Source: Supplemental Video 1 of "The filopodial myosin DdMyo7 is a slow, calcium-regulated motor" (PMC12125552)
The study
The authors purify a forced dimer of the motor region of DdMyo7, a myosin that the amoeba Dictyostelium needs to make filopodia, and characterise its motor properties on actin in vitro.

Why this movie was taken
It is an example from the TIRF single-molecule assay. There are no cells. Tetramethylrhodamine-labelled, biotinylated rabbit skeletal muscle F-actin (red) is fixed to a coated coverslip. GFP-tagged motor dimers (shHMM-FD, green), made in talA-null Dictyostelium cells, are flowed in at 10 nM with 30 µM MgATP and added light chains CalA and CalB. A green spot can be a motor on a filament or one elsewhere on the surface. One cropped two-colour field; the yellow arrowhead was added by the authors to point out one motor. The methods give 3.5 s between frames; the printed clock, apparently min:s, runs from 00:00 to 00:47. Scale bar 5 µm. The exact condition is not stated for this clip; it is presumably the standard assay without added calcium.

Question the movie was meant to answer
What does an individual DdMyo7 motor dimer do on a single actin filament when ATP is present?

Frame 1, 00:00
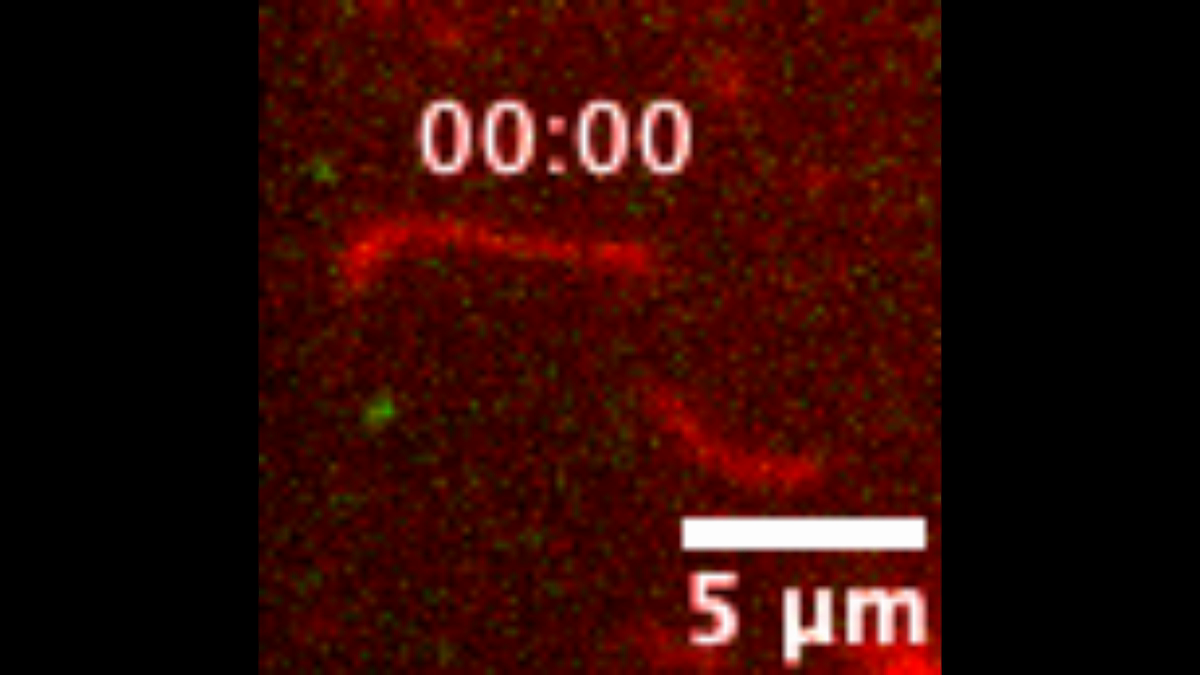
This is a myosin track rebuilt from purified parts: actin filaments tethered to glass through biotin, and GFP-tagged DdMyo7 motor dimers arriving from solution with ATP as fuel. Each motor head cycles between tight and weak actin binding, with ATP releasing it and phosphate release accompanying the return to strong binding and the power stroke. CalA and CalB are supplied as light chains, probably to stiffen the lever arm that amplifies the stroke. In cells DdMyo7 is needed to make filopodia, and forcing two motor regions together asks whether a pair of heads can keep hold of one filament, one head staying bound while the other steps. A processive dimer should travel steadily one way; a non-processive one should bind briefly and leave, or diffuse without direction.

At the start, the tracks are in place but no motor is clearly engaged. Two rhodamine-actin filaments lie on the surface, one roughly 7 µm long around its bend and a shorter curved one, and neither carries a distinct GFP spot above the noise. The clearest GFP spot, and a fainter one, sit away from both filaments, so they are probably motors stuck to the glass. Filament polarity is unmarked, so direction relative to the barbed end cannot be read directly.

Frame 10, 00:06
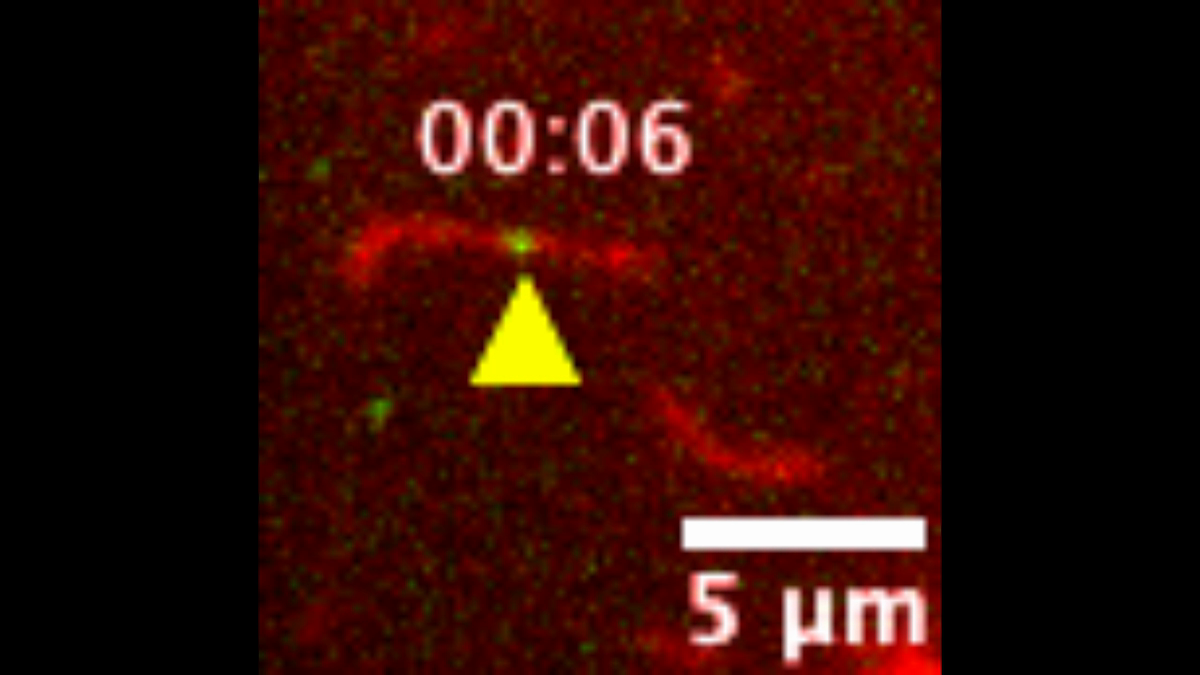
A DdMyo7 dimer has now landed on actin. A distinct GFP spot sits near the middle of the longer filament, where there was none at 00:00, and this is the motor the authors mark. It came from solution, and at least one head must have entered a strongly bound state, because a freely diffusing dimer would blur away within an exposure. Scarce ATP is unlikely to be what holds it: at myosin V's ATP-binding rate, about 0.9 per µM per second (PMC3572133), a head would wait only some 40 ms at 30 µM. If DdMyo7 is similar, slow ADP release is the likelier reason for a long grip.

Another dimer probably touched the same filament earlier. At 00:03 a faint but real GFP signal lay about 0.5 µm farther from the bent end, only a third as bright as the present spot, and by 00:06 that place is empty. If it were the same motor it would have had to brighten threefold and travel toward the bent end at about 0.16 µm/s, so a separate, brief landing is more likely. No stepping is shown yet. The two off-filament spots have not moved measurably, supporting their reading as motors stuck to the glass.

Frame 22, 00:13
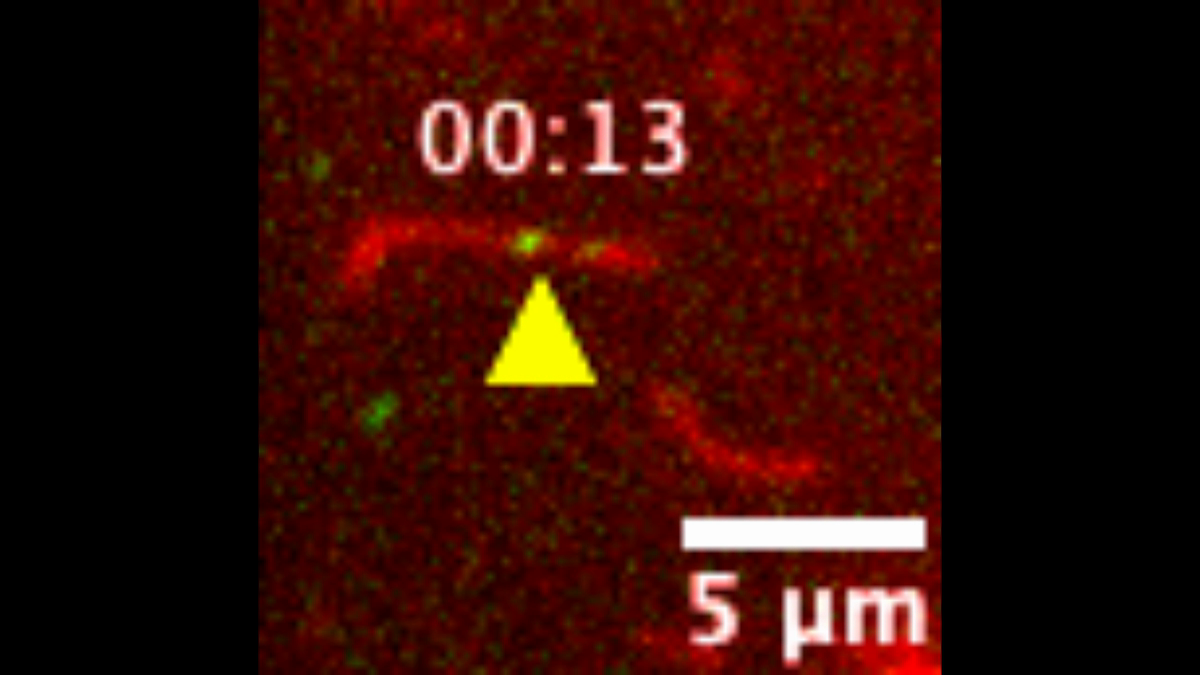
The DdMyo7 dimer keeps its hold on the filament and has probably begun to creep along it. It stays bound for at least 7 s and shifts about 0.2 µm away from the bent end, in two displacements of the same sign, while the glass-stuck motor nearby stays put to within a few tens of nanometres. That gives roughly 30 nm/s. The shift is small and the filament itself wobbles, so slow stepping is likely but not yet secure.

If it is stepping, the heads are probably alternating, one gripping actin while the other swings forward. A dimer with inactive heads could also stay bound, but should not advance.

A weak GFP signal now also lies about 1.3 µm nearer the straight end, possibly a second dimer landing, though one frame cannot establish lasting binding.

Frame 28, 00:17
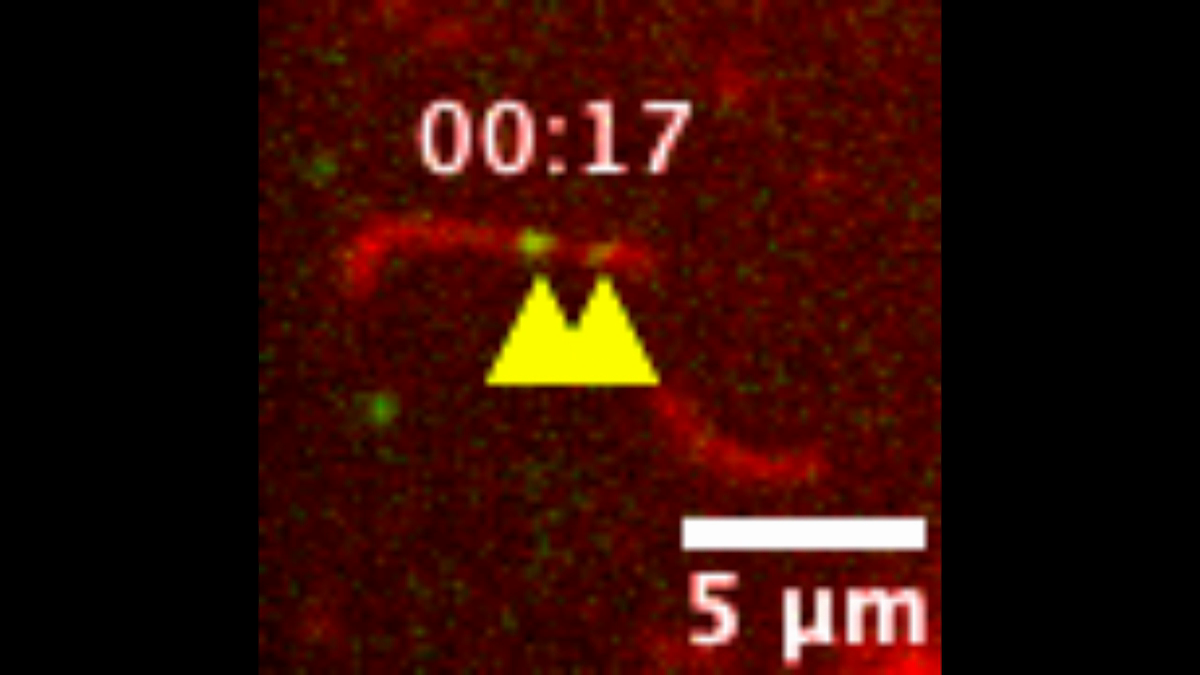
A second DdMyo7 dimer is now probably engaged on the same filament, and the first has stayed bound for at least 10 s. The weak GFP signal seen at 00:13 persists about 1.4 µm nearer the straight end, and the authors now mark it, so it was probably a real landing and not noise.

Both dimers appear to have shifted toward the straight end, each by about 0.15 µm. For the first, this is a further displacement in the same direction, about 0.3 µm in all, or roughly 30 nm/s. The glass-stuck motor moved less, and mostly across that direction, which strengthens the case for stepping. Some of the shared shift could still be wobble of the filament beneath them.

Agreement in direction is what actin polarity predicts, because every subunit offers the heads the same oriented binding site. If DdMyo7 is barbed-end directed, as most myosins are, the straight end is probably the barbed end.

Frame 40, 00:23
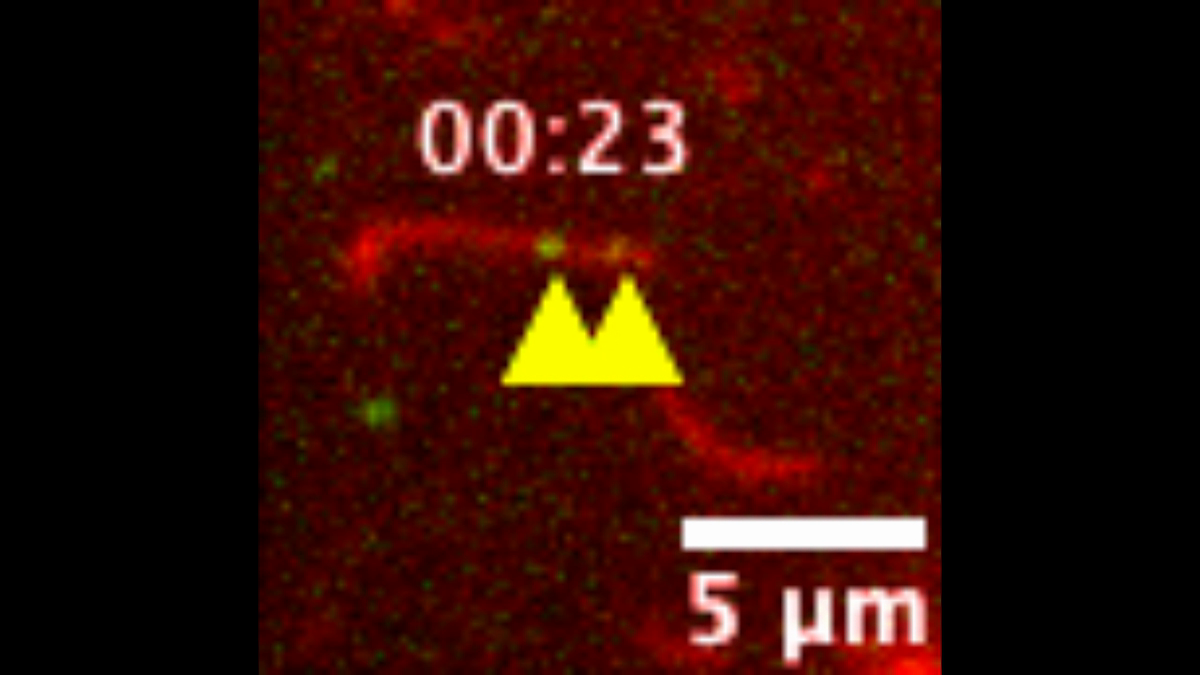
Both DdMyo7 dimers are now walking along actin, and directed stepping is much more secure. Over about 6 to 7 s each advances roughly 0.3 µm toward the straight end, while the filament's ends stay nearly in place and the glass-stuck motor shows no matching shift, so wobble cannot easily explain it. The first dimer has covered about 0.6 µm in 17 s without visibly letting go, and random diffusion would be unlikely to carry two motors the same way so persistently.

Their spacing stays near 1.4 µm, so they move at similar speeds, around 50 nm/s. The first dimer averaged only about 30 nm/s in its first 10 s, but with so few steps that difference could be chance. If each step spans about 36 nm, the actin half-repeat used by myosin 5a (PMC3777900), that is only one to two steps per second. ATP binding at the myosin V rate would take a small fraction of that time at 30 µM, so a slower transition, perhaps ADP release, may keep the heads attached and set the pace. Individual steps are not resolved here.

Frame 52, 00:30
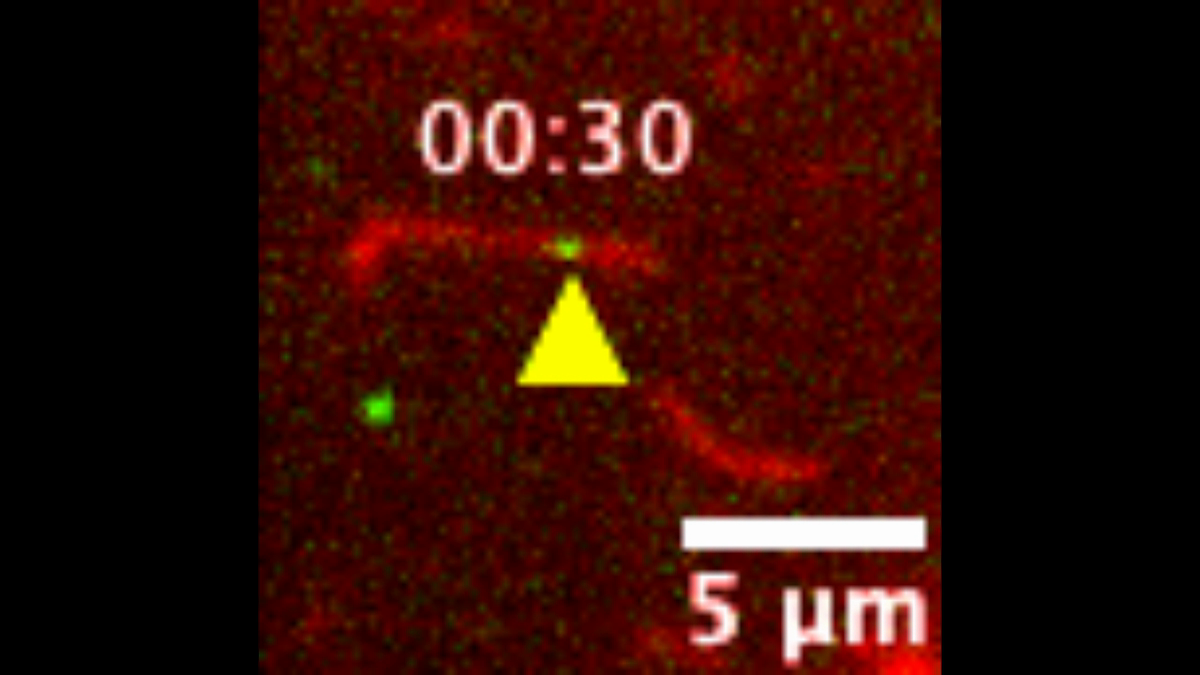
The second DdMyo7 dimer's signal has ended, by release or bleaching, while the first keeps walking. The second was still bound at 00:27, slightly farther along and no dimmer, but its GFP is gone by 00:30. It was last seen about 0.7 µm short of the straight end, too far to cover in one 3.5 s interval at its earlier speed, so it probably did not walk off the end. Both heads may have been weakly bound together, letting the dimer diffuse away. Bleaching is about as plausible: this motor was only some 40% as bright as the first throughout, perhaps carrying one working GFP, so a single bleaching event could hide a dimer that is still walking. Defocus is unlikely, because the first dimer stays bright.

The glass-stuck spot abruptly doubles in brightness between 00:27 and 00:30, far more than the first dimer, so a second motor has probably stuck beside it or a dark GFP has recovered.

The first dimer advances nearly another 0.4 µm in the same direction, about 55 nm/s, bringing its run to 1 µm in 24 s. If steps are about 36 nm, that is some 28 in succession, so the heads must usually overlap their strongly bound periods. Its pace holds with its neighbour's signal gone, as expected if each dimer steps independently.

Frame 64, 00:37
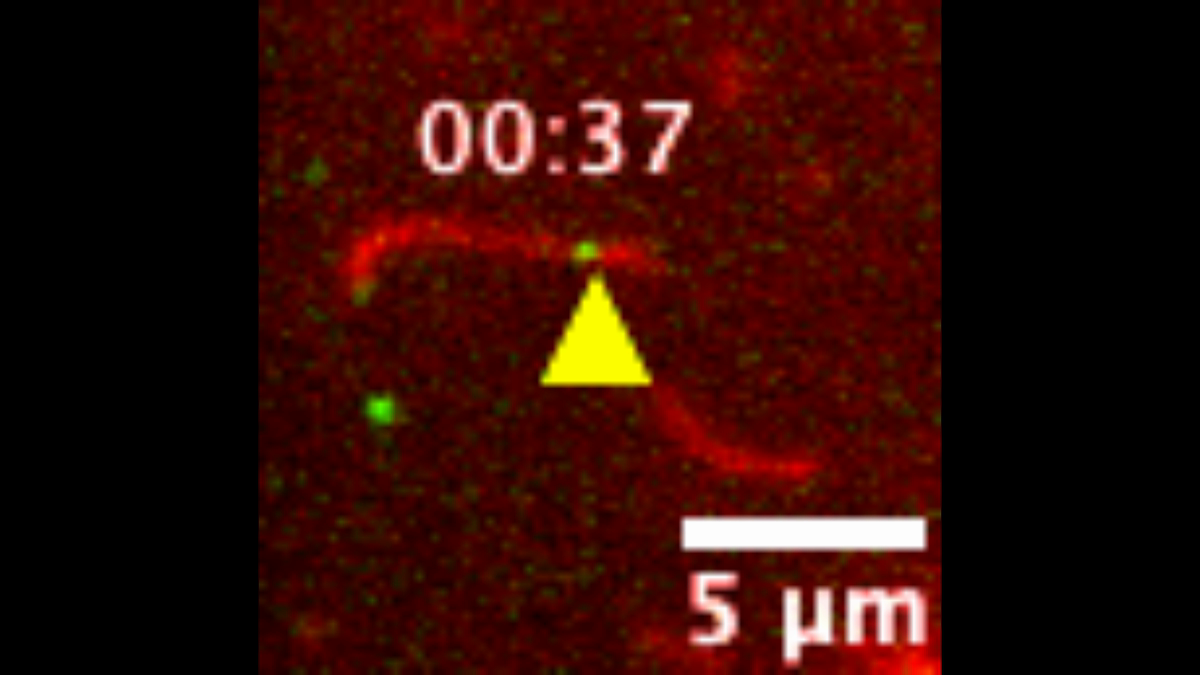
The first DdMyo7 dimer is still walking, so its heads have kept handing over without both letting go. It advances a further 0.4 µm toward the straight end, passing through an intermediate position at 00:34, at 55–60 nm/s, much as before. Its run now totals about 1.4 µm in 31 s, with roughly 1.5 µm of filament still ahead. The glass-stuck motor barely moves, so this is travel along actin and not field drift.

Another dimer has probably landed at the bent end: a GFP signal appears on the actin just inside the tip at 00:34 and persists at 00:37. It shifts about 0.25 µm toward the tip, opposite to the walkers. That is not yet evidence for reverse stepping, because the dimer may be weakly held and sliding. The bent segment could also be a separate, overlapping filament with its own polarity, along which an ordinary walker would move the other way.

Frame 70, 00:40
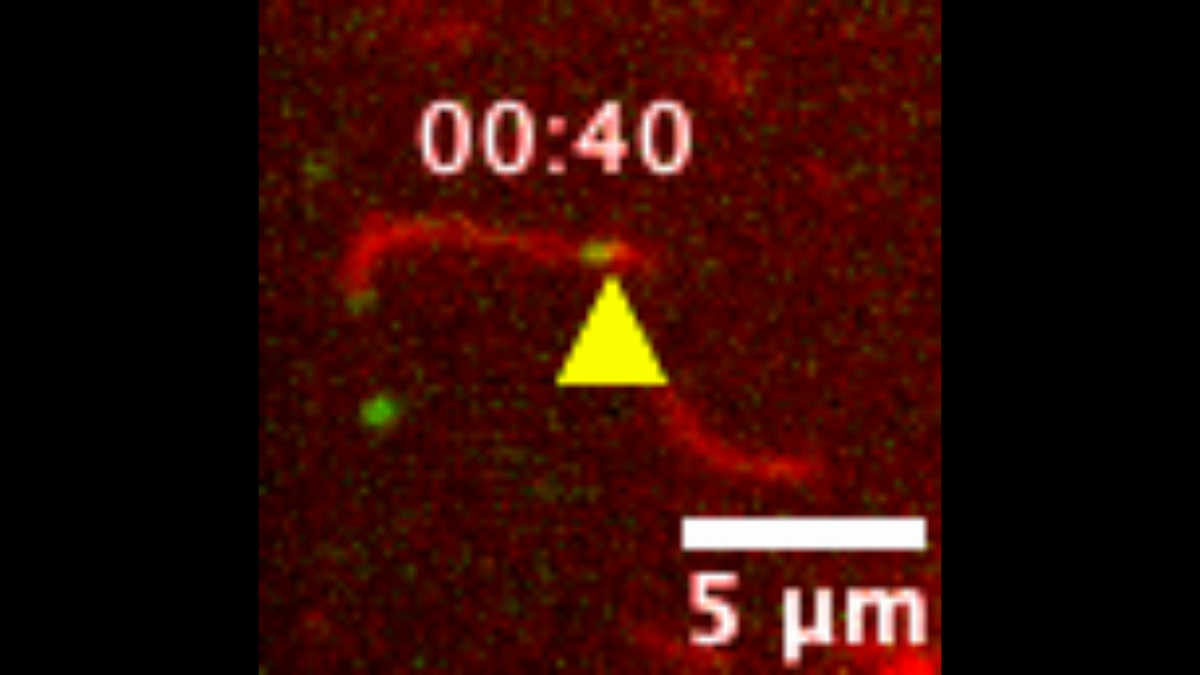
The first DdMyo7 dimer is still stepping toward the straight end, so its run now spans about 34 s and 1.7 µm without a visible release. It gains another 0.25 µm in this interval, or 75–80 nm/s. A motor taking only one or two steps per second should vary this much between single intervals by chance, and position error adds to it, so there is no good evidence that it has sped up. Its heads are probably cycling at much the same rate as before, with roughly 1.2 µm of filament still ahead. Its GFP is dimmer and broader, but the glass-stuck motor has dimmed and broadened too, so a focus change is likelier than a bleached GFP or a loosening grip.

The GFP signal at the bent end persists, making a real binding event more likely. It shifts outward by another 0.2 µm, about 0.4 µm in 7 s, a pace like the walkers' but in the opposite direction. The actin tip shows no shift beyond its usual scatter, so a swinging tip does not clearly explain it. A dimer walking on a separate, oppositely oriented segment or sliding while weakly held both remain possible.

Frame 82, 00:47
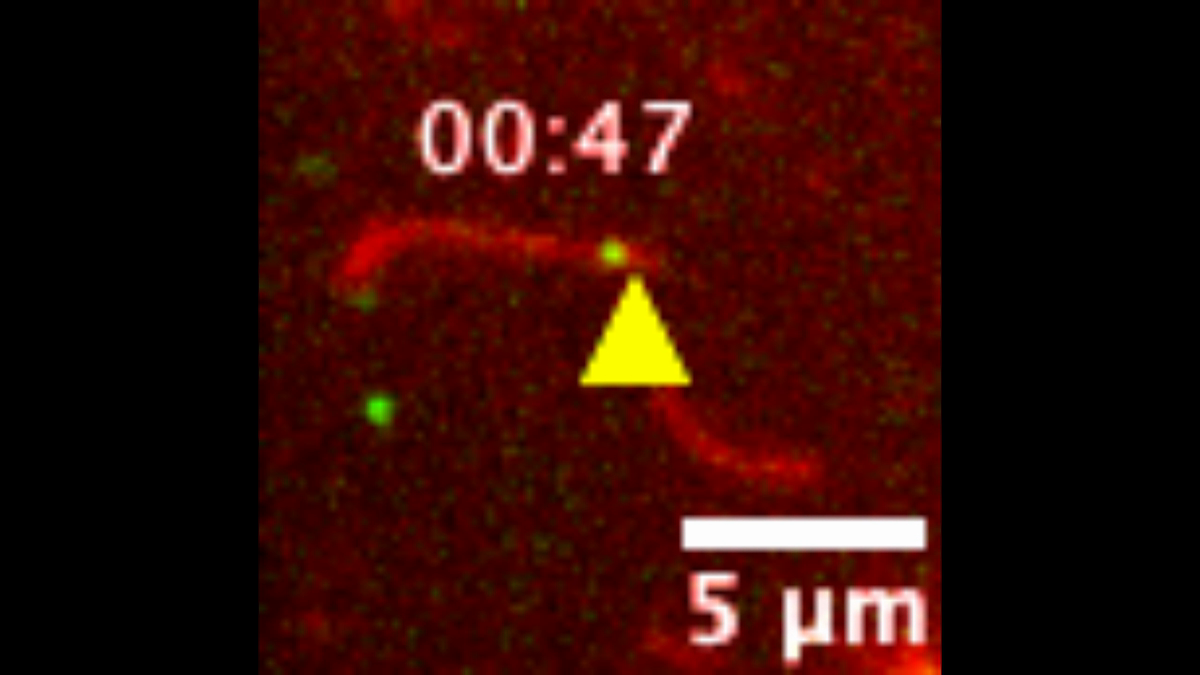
The first DdMyo7 dimer is still walking when the record ends, so a single two-headed motor has moved processively for about 41 s. It gains another 0.3 µm toward the straight end, about 45–50 nm/s, while the glass-stuck motor stays put. The faster 00:40 interval was therefore not sustained, as expected from chance variation in stepping plus position error. The whole run is about 2.0 µm, roughly 55 steps if each spans 36 nm, and is a lower limit because release is never seen. Both GFP spots have sharpened together, which supports a focus change and not a weakened grip at 00:40.

The dimer still has roughly 0.9 µm of actin ahead, so what happens at the filament end remains untested. In a filopodium, such stepping could carry the motor toward the tip, if it is barbed-end directed.

At the bent end, the faint GFP signal has stopped moving and stays at or just beyond the actin tip. That fits a dimer that reached the end of its segment and stayed, or one that slipped off and stuck to the glass; its two earlier shifts are too few to tell.

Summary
This system rebuilds a filopodial motor's track from purified parts. The forced DdMyo7 dimers bind tethered actin and use ATP to cycle their heads between strong and weak attachment. At 00:00 no motor is clearly engaged. By 00:06 a dimer has landed on the longer filament, after a fainter, brief signal at 00:03. It creeps at about 30 nm/s for 10 s, then from about 00:17 advances toward the straight end at roughly 55 nm/s, covering about 2.0 µm in 41 s and still bound at 00:47. A second, dimmer dimer appears at 00:13, walks the same way at about 45 nm/s, and loses its signal by 00:30, through release or bleaching. A GFP spot stuck to the glass stays nearly still, so drift cannot explain the travel. From 00:34 another GFP signal shifts outward at the bent end and then stops at the tip. The simplest mechanism is that one head usually holds actin while its partner finds the next site, with both heads rarely weak together. The steps, the nucleotide states and the filament's polarity are not visible here.

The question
With ATP present, an individual DdMyo7 motor dimer can bind one actin filament and walk along it processively in one direction. The first dimer shows this clearly from 00:13 to 00:47, and the second supports it from 00:13 to 00:27. The movie answers clearly for these motors, but only partly for the population, because it is a chosen example with two walkers. In the paper's full-field movie, motors on glass do not travel, and many on actin do not measurably travel either. The clip cannot give typical run length, since one run outlasts the record and the other may have ended by bleaching. It shows neither that motion needs ATP nor that it is barbed-end directed. That each spot is one dimer is assumed from the assay, not measured.

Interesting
Both dimers move at a similar, slow pace, and the first keeps it after its neighbour's signal disappears. Fly myosin-7a bound to its partner M7BP is slower still, about 8 nm/s (PMC7835385), while a forced myosin 10 dimer reaches about 190 nm/s in abundant ATP (PMC3777900). Each dimer's own slow chemical step, perhaps ADP release, may set the speed. I am fairly confident of the pace but not of its cause. Varying ATP and ADP, with optical-trap measurement of steps, would test it.

At the bent end, a GFP signal moves outward about 0.4 µm in 7 s, opposite to the walkers, then stays. The actin tip does not clearly move with it. The bend may be a separate filament of opposite polarity, or the dimer may have slid while weakly held. Confidence is low, because only two shifts were seen. Polarity-marked filaments would distinguish these.

The second dimer vanishes about 0.7 µm short of the straight end, while the first persists. It was only about 40% as bright as the first, so it may have had a single working GFP, and bleaching is about as likely as release. If it did detach, runs can end by chance without a filament end. Comparing run times with bleaching times of immobile motors, across many runs, would test this.

